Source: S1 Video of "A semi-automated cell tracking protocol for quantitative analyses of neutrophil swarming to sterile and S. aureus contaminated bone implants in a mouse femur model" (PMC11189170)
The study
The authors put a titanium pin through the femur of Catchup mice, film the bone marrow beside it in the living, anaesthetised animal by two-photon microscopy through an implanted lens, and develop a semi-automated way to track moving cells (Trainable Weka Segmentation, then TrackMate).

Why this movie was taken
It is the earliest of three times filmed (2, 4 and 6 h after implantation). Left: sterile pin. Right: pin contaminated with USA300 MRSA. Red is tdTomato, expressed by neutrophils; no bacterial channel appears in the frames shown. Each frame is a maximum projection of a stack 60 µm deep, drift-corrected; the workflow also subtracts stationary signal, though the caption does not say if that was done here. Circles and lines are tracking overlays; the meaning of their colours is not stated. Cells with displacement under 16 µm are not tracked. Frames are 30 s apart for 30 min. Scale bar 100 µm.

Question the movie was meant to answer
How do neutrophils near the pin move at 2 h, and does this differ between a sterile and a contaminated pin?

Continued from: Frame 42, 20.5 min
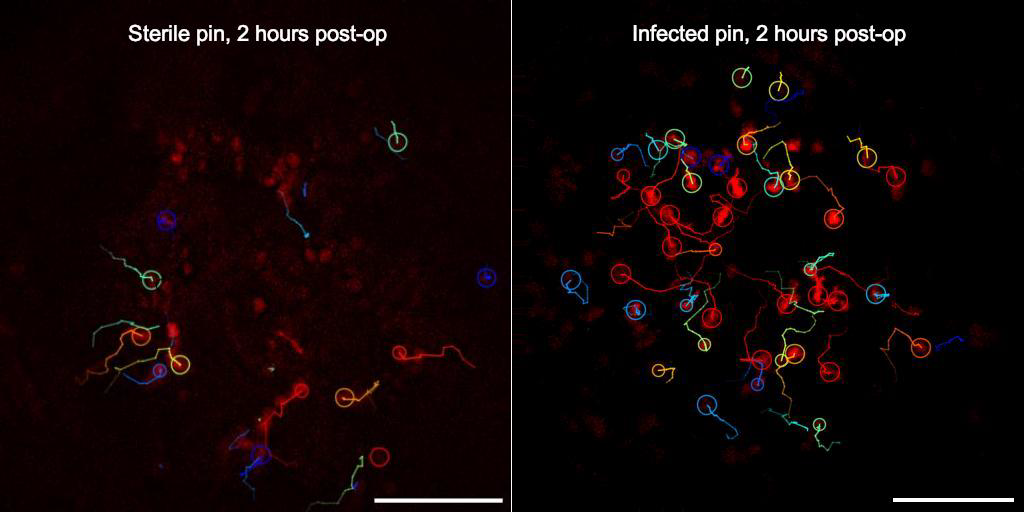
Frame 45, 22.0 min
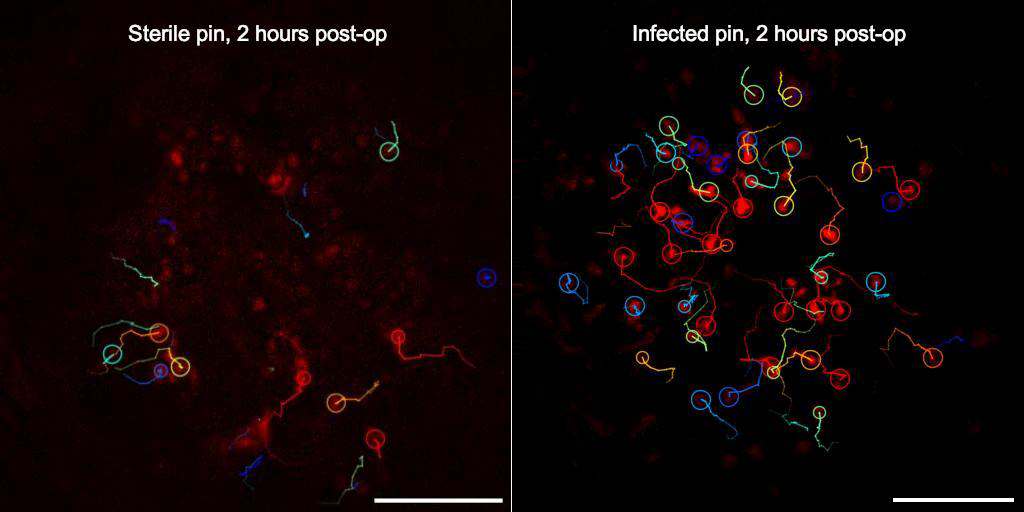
Neutrophils beside the contaminated pin now share a direction over a wider area than in the earlier column, but they are not collecting. At least six cells in the upper half crawl inward, about 14-24 µm each, while several other neutrophils barely move, so this is not simply tissue drift. A broad weak gradient or parallel marrow spaces could guide them. Spacing argues against one close target: two inward-moving neighbours spread from about 27 to 39 µm, and a touching pair parts from 14 to 34 µm as one cell turns sideways. One leader does close from 26 to 12 µm on a neighbour, and a loose trio near the centre holds without clear growth. Lower down, another pair parts from 12 to 33 µm.

Beside the sterile pin, movement is slower for now, reaching about 10 µm/min. Two flank cells stay put while a third advances about 14 µm, so slight local gathering remains possible, though lost tracks limit the count.

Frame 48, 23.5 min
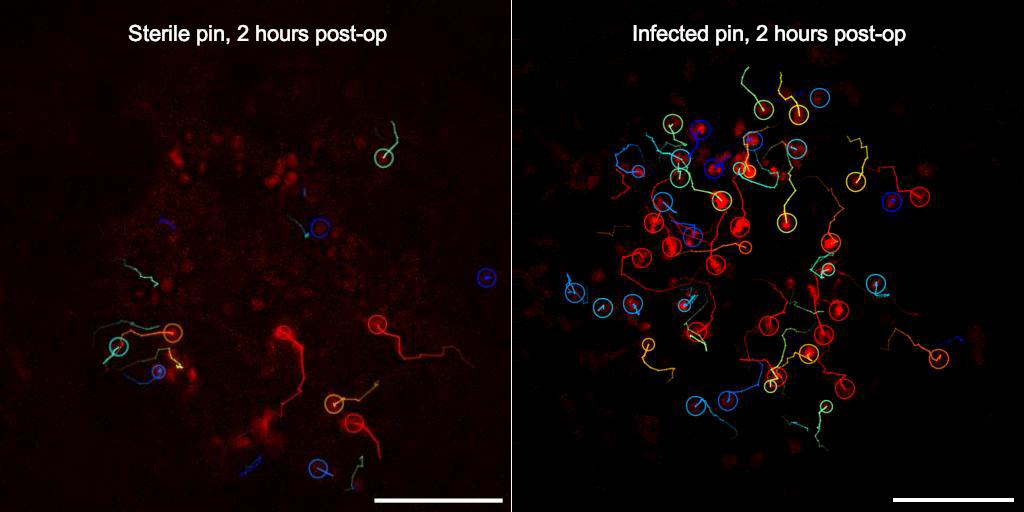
Neutrophils beside the contaminated pin keep their shared inward heading, which makes a weak gradient or common route more plausible than chance alignment. At least six upper cells advance about 13-18 µm each. One neighbour crawls about 14 µm the opposite way and meets an inward-moving cell, closing from 23 to 9 µm, so the cue does not steer every cell. Lower down, a loose trio opens as one cell crawls about 24 µm away; its two farther-apart members separate from about 26 to 46 µm. Accumulation, which LTB4 relay should produce, is still absent.

Beside the sterile pin, the slowdown at 22.0 min was brief. One bright neutrophil's tracked position advances about 39 µm, an apparent 26 µm/min and the fastest here, as stretched signal gives way to a compact front. That probably includes rear retraction, or overlapping cells, as signal already lay along the route. Two others crawl about 19-22 µm. Flank cells do not tighten, further weakening local gathering there.

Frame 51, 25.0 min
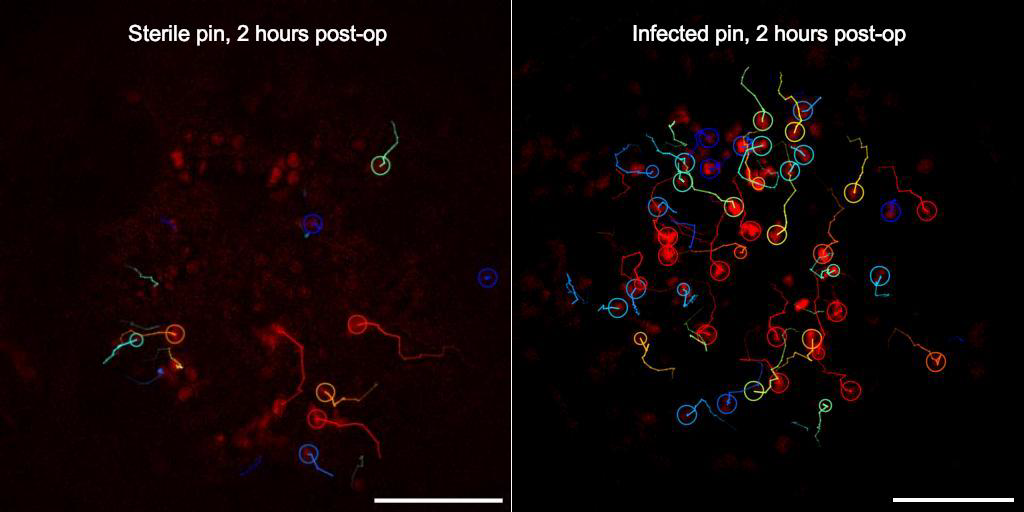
Neutrophils beside the contaminated pin keep their inward flow, but it still leads to no shared endpoint, so a weak cue or common route fits better than a swarm centre. Upper cells advance about 8-15 µm; they crawl slightly slower overall than at 23.5 min, but fewer turn back, so the population's net inward drift is not reduced. Lower down, two neutrophils slide past each other in opposite directions, and another pair meets nearly head-on, closing from about 38 µm to overlap as both crawl in. Two others touch midway, then sit about 17 µm apart, while an upper pair parts from 8 to 32 µm, though crowding makes that track uncertain. A bright uncircled neutrophil also moves about 16 µm, so tracking misses some motile cells.

Beside the sterile pin, four neutrophils on one flank all crawl inward, the fastest about 29 µm, near 19 µm/min. Two close from about 45 to 28 µm, but no cluster forms. The bright neutrophil that ran at 23.5 min fades and loses its track, possibly by spreading or moving in depth, so its arrival cannot be counted as recruitment.

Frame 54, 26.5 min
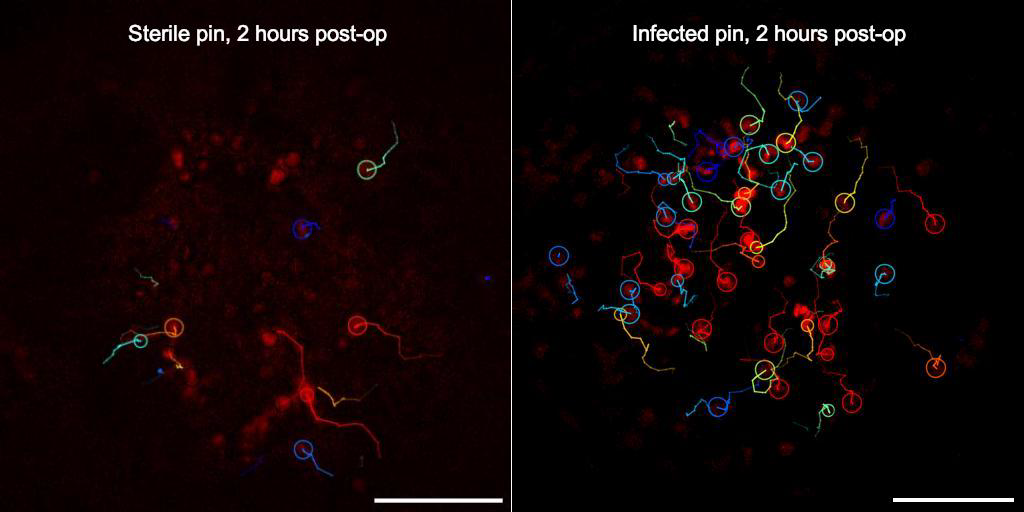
Neutrophils beside the contaminated pin now show inward flow ending in central contacts, making local attraction somewhat more plausible, though still short of a swarm. One cell crawls about 19 µm toward a slower bright neighbour, closing from 21 to 8 µm, while a third holds about 18 µm from that neighbour. Just above, another pair closes from 28 to 12 µm. Upper cells still advance about 11-20 µm, so the inward drift continues at much the same pace. Yet a touching pair on one flank parts from 16 to 33 µm, and two cells meet elsewhere, closing from 32 to 8 µm. Chance turnover therefore remains a good explanation until a centre keeps its arrivals.

Beside the sterile pin, one neutrophil crawls about 20 µm onto the route the bright runner used, supporting a shared path. It nears a second cell until one track ends, leaving a single bright mass that is probably overlapping cells. It then pauses there, so injury alone may also produce local gathering.

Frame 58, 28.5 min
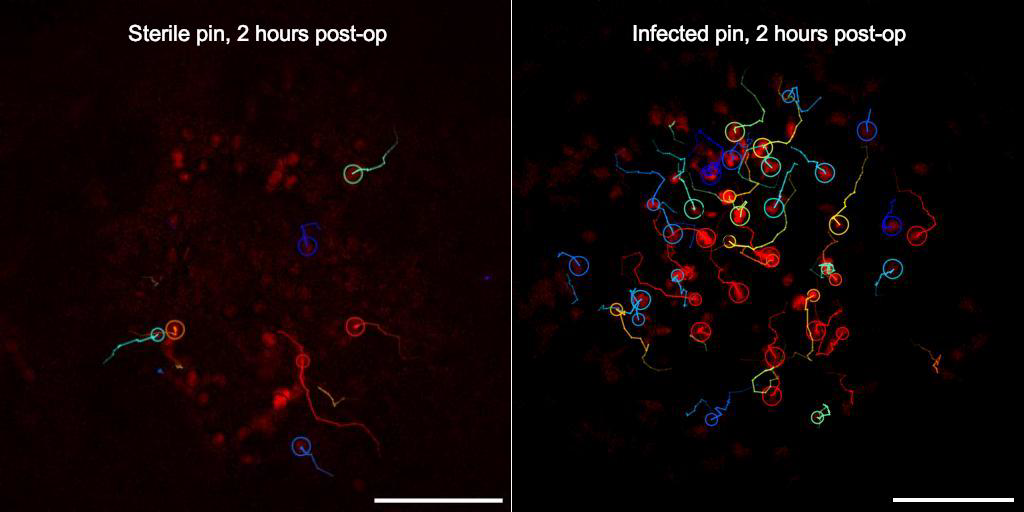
Neutrophils beside the contaminated pin have broken the central contacts I described at 26.5 min, so the local attraction I favoured there again looks weak. The cell that had reached the bright neighbour crawls on about 23 µm, leaving them nearly 38 µm apart, while that neighbour moves about 22 µm the other way until it overlaps the third cell. The pair above opens from 12 to about 18 µm. Lower down, a neutrophil reaches a bright mass, pauses for about half a minute, then passes it. Cells on both flanks still crawl inward about 18-19 µm, so a broad weak cue or shared routes remain possible without lasting retention.

Beside the sterile pin, the bright mass seems to split, supporting overlap: compact signal shifts about 20 µm to the nearby row, while the tracked position moves about 26 µm elsewhere, possibly after an identity switch. One flank neutrophil closes from 28 to 14 µm on a stationary neighbour, again only a single approach.

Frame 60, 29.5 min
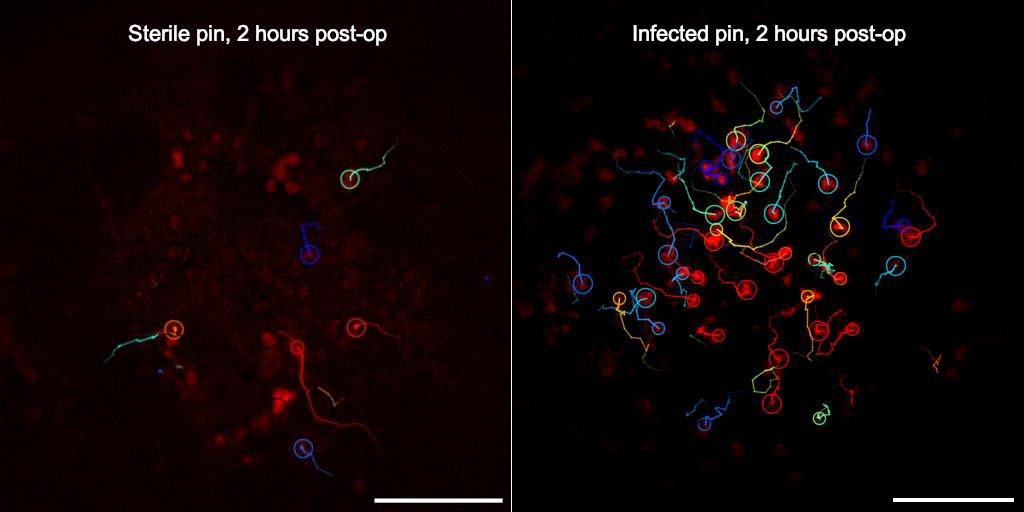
Neutrophils beside the contaminated pin end the movie with a central convergence, so I dismissed local attraction too readily at 28.5 min. Five cells draw in from a spread of about 40 to 30 µm. One crawls about 18 µm inward, the cell that left the bright neighbour crawls another 15 µm and closes from 20 to 10 µm on a different one, and a pair above them closes to near overlap. A shared weak cue could do this, but so could crossing routes, and one minute cannot show LTB4-relayed retention. Elsewhere, pairs part from about 10 to 27 µm and 16 to 27 µm.

Beside the sterile pin, tracked cells move only about 5-11 µm, and the cell approaching its stationary neighbour loses its track, leaving contact unresolved.

Over the half hour, contamination coincides with more motile neutrophils and more frequent encounters, with similar top speeds and no sustained swarm in either marrow. One field per condition cannot establish that infection caused the difference.

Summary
Bone marrow holds a reserve of neutrophils, retained partly by CXCL12-CXCR4 and released by inflammatory signals such as CXCR2 ligands [PMC8202015]. By 2 h after pinning, neutrophils crawl in both marrows, typically at about 5-6 µm/min with bursts to 15-20 µm/min, so injury alone can mobilise them. Beside the contaminated pin, more cells move, and they meet and part repeatedly. Several stream in a column (14.0-15.5 min), then many upper cells head inward (22.0-26.5 min). Five converge centrally at 29.5 min, too late to show whether they stay. Nothing seen requires LTB4 relay; shared paths, weak cues and crowding could suffice.

Beside the sterile pin, fewer neutrophils migrate, but they do so mostly inward from the edge of the field. The bright group and row present at the start dissolve: the group opens into a ring by 6.0 min and has lost nearly all its bright area by 12.5 min. Dispersal, depth change or subtraction of stationary signal could explain this; a general loss of signal does not, since other cells brighten. About four neutrophils gather elsewhere at 6.0 min and hold until one leaves at 14.0 min. A bright, blurred mass appears at 15.5 min where a runner arrives, and persists in altered form to 29.5 min. Small, temporary gathering therefore occurs without bacteria.

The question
The movie answers this partly. Neutrophils beside both pins have similar typical and top speeds, apart from one uncertain sterile run at 23.5 min. More migrate beside the contaminated pin: about 19 tracked cells against 11 at 0.0 min, and about 40 against 6 at 29.5 min. Direction differs too: about 28 of 39 sterile tracks end nearer the field centre and 6 farther, against 46 and 33 of 97 beside the contaminated pin, where cells starting centrally tend to move out. Neither marrow shows a clear, growing swarm. In a companion 2 h movie of a contaminated pin, neutrophils do pack into a dense, growing cluster within the half hour, so swarm-like gathering can occur this early and would have been visible here.

The counts depend on detection, depth, cell density and the 16 µm displacement cutoff. Without visible pins or bacteria, movement toward either cannot be judged. One field per condition cannot establish that infection caused the difference.

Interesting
1. The number of tracked neutrophils diverges: beside the contaminated pin it climbs to about 50 by 22-24 min before easing, while beside the sterile one it rises to nearly 20 by about 14 min, then falls to 6. Bacterial products may sustain mobilisation. I am moderately sure of the counts, but not of the cause. Replicate mice, density-normalised manual counts and killed bacteria would test it.

2. Peripheral neutrophils head inward in both marrows, most consistently beside the sterile pin and most visibly beside the contaminated one at 22.0-26.5 min, while some neighbours stall or oppose it. A damage gradient, a weak bacterial cue or marrow spaces could guide them. I am fairly sure of the alignment, but unsure of the guide. Labelled vessels, pin and bacteria, and CXCR2 or LTB4-receptor blockade would help.

3. Beside the sterile pin, one group dissolves while a second gathers (6.0-12.5 min) and a bright mass forms on a runner's route (from 15.5 min), so injury alone may gather cells briefly. My confidence is moderate for the second group and low for the mass, since depth and overlap could mimic it. Examining the unprojected stacks, sparsely labelling neutrophils and marking dead cells would show whether arrivals stay, and around what.

